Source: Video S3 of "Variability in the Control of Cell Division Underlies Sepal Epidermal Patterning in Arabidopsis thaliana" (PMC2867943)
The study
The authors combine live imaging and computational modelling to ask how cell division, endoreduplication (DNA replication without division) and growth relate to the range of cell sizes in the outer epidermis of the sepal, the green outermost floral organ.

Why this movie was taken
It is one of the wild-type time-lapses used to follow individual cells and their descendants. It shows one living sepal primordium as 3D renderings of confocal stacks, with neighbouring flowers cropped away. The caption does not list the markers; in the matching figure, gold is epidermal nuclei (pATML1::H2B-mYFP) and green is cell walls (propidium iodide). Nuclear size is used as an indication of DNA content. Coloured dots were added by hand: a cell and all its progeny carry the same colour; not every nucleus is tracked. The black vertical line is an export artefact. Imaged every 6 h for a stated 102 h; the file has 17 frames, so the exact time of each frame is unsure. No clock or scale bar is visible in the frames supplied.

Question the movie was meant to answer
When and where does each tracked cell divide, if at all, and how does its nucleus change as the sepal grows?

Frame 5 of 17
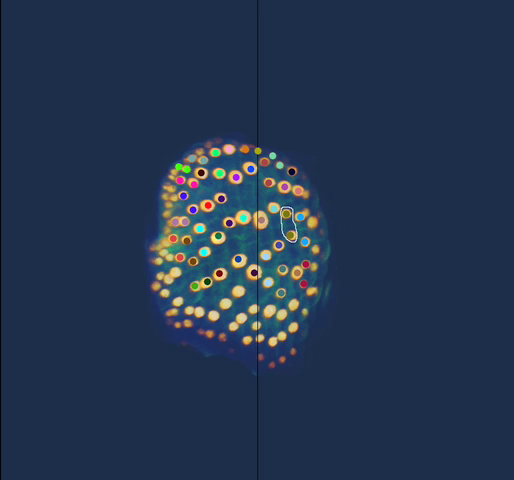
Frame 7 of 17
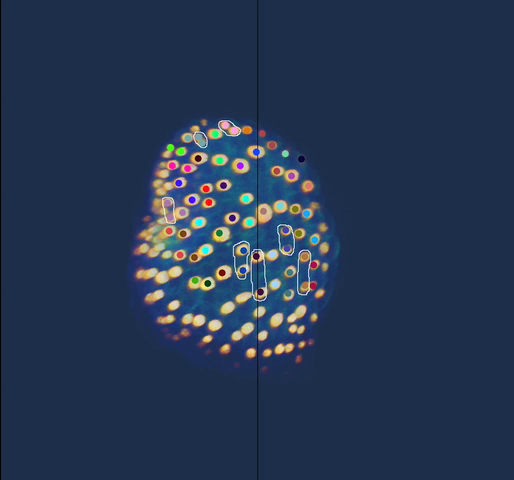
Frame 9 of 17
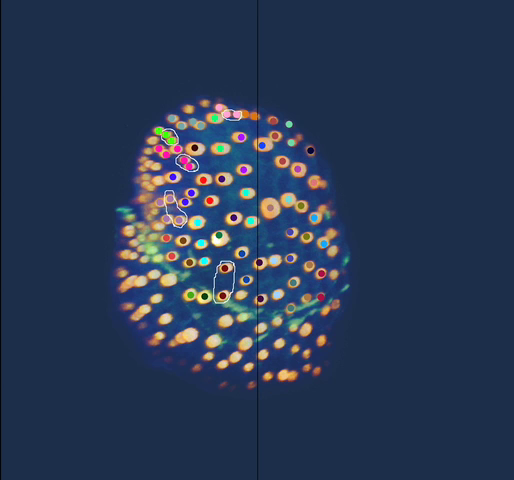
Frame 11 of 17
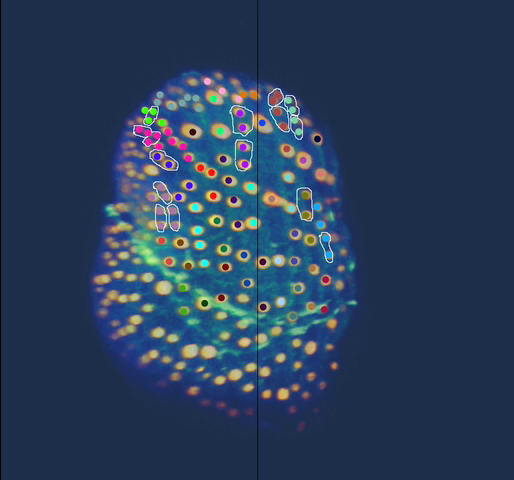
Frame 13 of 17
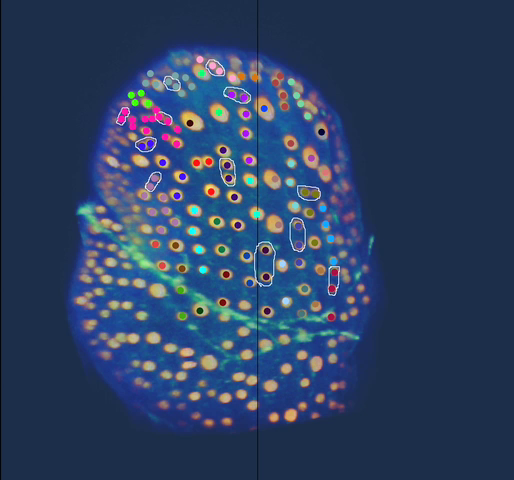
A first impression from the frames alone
Two adjacent lineages run the same ordered programme: the tipward daughter divides each time, and the series ends in a close side-by-side pair. Seen: in one lineage the founder divides lengthwise by frame 5, its tipward daughter divides lengthwise by frame 11, and the tipward granddaughter divides side by side by frame 13. The neighbouring lineage repeats this order at frames 10, 12 and 16. In both, the basal relatives stay whole to frame 17, and the terminal pair is small and faint in H2B. A third lineage on the opposite flank ends in a similar tipward side-by-side pair by frame 13. Established: stomatal lineages make unequal divisions followed by one symmetric guard-cell division. Inference: these may be stomatal lineages sharing a tipward polarity, which the notes do not describe. The sample is small, and at least two other lineages (for example one upper-blade lineage where the basal daughter divides by frame 14) do not follow the rule.

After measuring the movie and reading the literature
Two neighbouring sepal lineages look stomatal, order possibly chance
Two neighbouring cell families in a growing sepal each split three times in the same order, the cell nearer the tip dividing each time and leaving a close side-by-side pair that may be pore cells, but a general "tip cell divides next" rule is not supported by the rest of this sepal or by two other movies.

What cannot be tested comes first. This movie has no pore, membrane or stomatal marker, so cell fate and polarity are inference. The one available test of a rule, counting sisters, does not support it.

What is seen is sound. Beside the large copper-rose cell, the olive founder divides lengthwise by frame 5, its tipward daughter by 11, and the tipward granddaughter side by side by 13. The aqua family does the same at 10, 12 and 16: 2 of 2 named lineages. Fig S4 turns out to be this same sepal at 6 and 12 h, with both cells still single and the dot method explained. The final pairs lie about 9-11 px apart against 15-20 px for newborn lengthwise sisters, and are dim: halo about 70 in the aqua pair, 193 in its basal relative. Basal relatives stay whole.

Is it a rule? Reading uncrowded lengthwise sister pairs by eye, not blind, I found the tipward sister first in 16 of 22, p=0.052. The two families that prompted the question supply four of the sixteen. Without them it is 12 of 18, p=0.24. Spring green does the reverse twice and ends in a basal pair; cyan, indigo, blue and brick each add a basal-first pair. In Video S2 and lgo Video S13 the readable pairs give 6 of 11. The shared order may well be chance.

What are the pairs? Probably guard cells. The authors label comparable series in Video S2 as meristemoid and guard-cell divisions, and a later paper reports final divisions in sepals almost universally oriented along the tip-base axis, which would set the two cells side by side. Against this, the authors say cells with four or five rounds are generally stomatal, and these have only three tracked rounds; the aqua sisters at frame 12 show no clear inequality (86 v 93).

A tip-directed polarity is not excluded. In leaves, ectopic BASL sits at the base-side end of cells, and the daughter inheriting the native domain has meristemoid identity suppressed. I found no paper testing this in sepals, but the searches cover only open titles and abstracts. The basipetal arrest wave explains it poorly, since it should stop tipward cells first.

The source reports one case of a faster upper daughter, the brown lineage, but in what I read counts no sisters. What remains as new is two more examples of known behaviour. Blind scoring of membrane-marked lineages with BASL and stomatal markers would settle it.

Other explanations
(1) Chance match of two lineages picked afterwards. For: 12 of 18 without them (p=0.24); 6 of 11 in S2 + S13; spring green does the reverse twice. Against: overall lean 16 of 22. About 60% as the reason for the matching order.
(2) Weak tip-directed polarity. For: ectopic BASL is proximal in leaf cells and the daughter inheriting the domain has meristemoid identity suppressed. Against: the same counts as in (1); no marker. About 20%.
(3) Tip-to-base timing gradient. For: Fig 3D wave. Against: the wave ends divisions from the top, so should stop tipward cells first; sisters are one cell apart. Not measured here. About 15%.
(4) Dot-tracking mistakes. Against: positions continuous, tracking method shown on this sepal. Under 5%.
For the final pairs only: (5) small pavement cells. For: no pore seen, three rounds only; red's pair forms at frame 10 with well-lit nuclei. About 30% per pair.

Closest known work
Nearest: PMC2867943 (source, opened by passages): same kind of series, meristemoid then guard-cell divisions, and one upper-daughter-faster case. Left as new: only two more examples in Video S3 and a sister count that gives no rule.
PMC13342852 (opened by passages): final symmetric divisions in sepals almost universally oriented proximodistally; explains side-by-side pairs, not the earlier order.
PMC6109230 (opened by passages): ectopic BASL proximal in leaf cells; not sepal lineages.
PMC10328556 (opened by passages): polarity domain inherited by the ground cell suppresses meristemoid identity; cotyledons.
PMC12599956 (opened by passages): giant-cell pattern in sepal and leaf; no sister rule in those passages.

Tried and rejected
DNA content from halo brightness: rendering and opaque dots prevent it. S1 scoring: dots too small and colours too close. S6 smaller-daughter position: no dots, and overview frames too coarse, so not measured. Slate colour matches in a check were noise; redone with sampled colours in a check. S2 was rescored with sampled coordinates, which changed the earlier by-eye tally from 3 v 2 to 4 v 3 (S2 + S13 from 5 v 4 in a check to 6 v 5). One S2 pair (teal, basal first) is oblique and its call is weak.

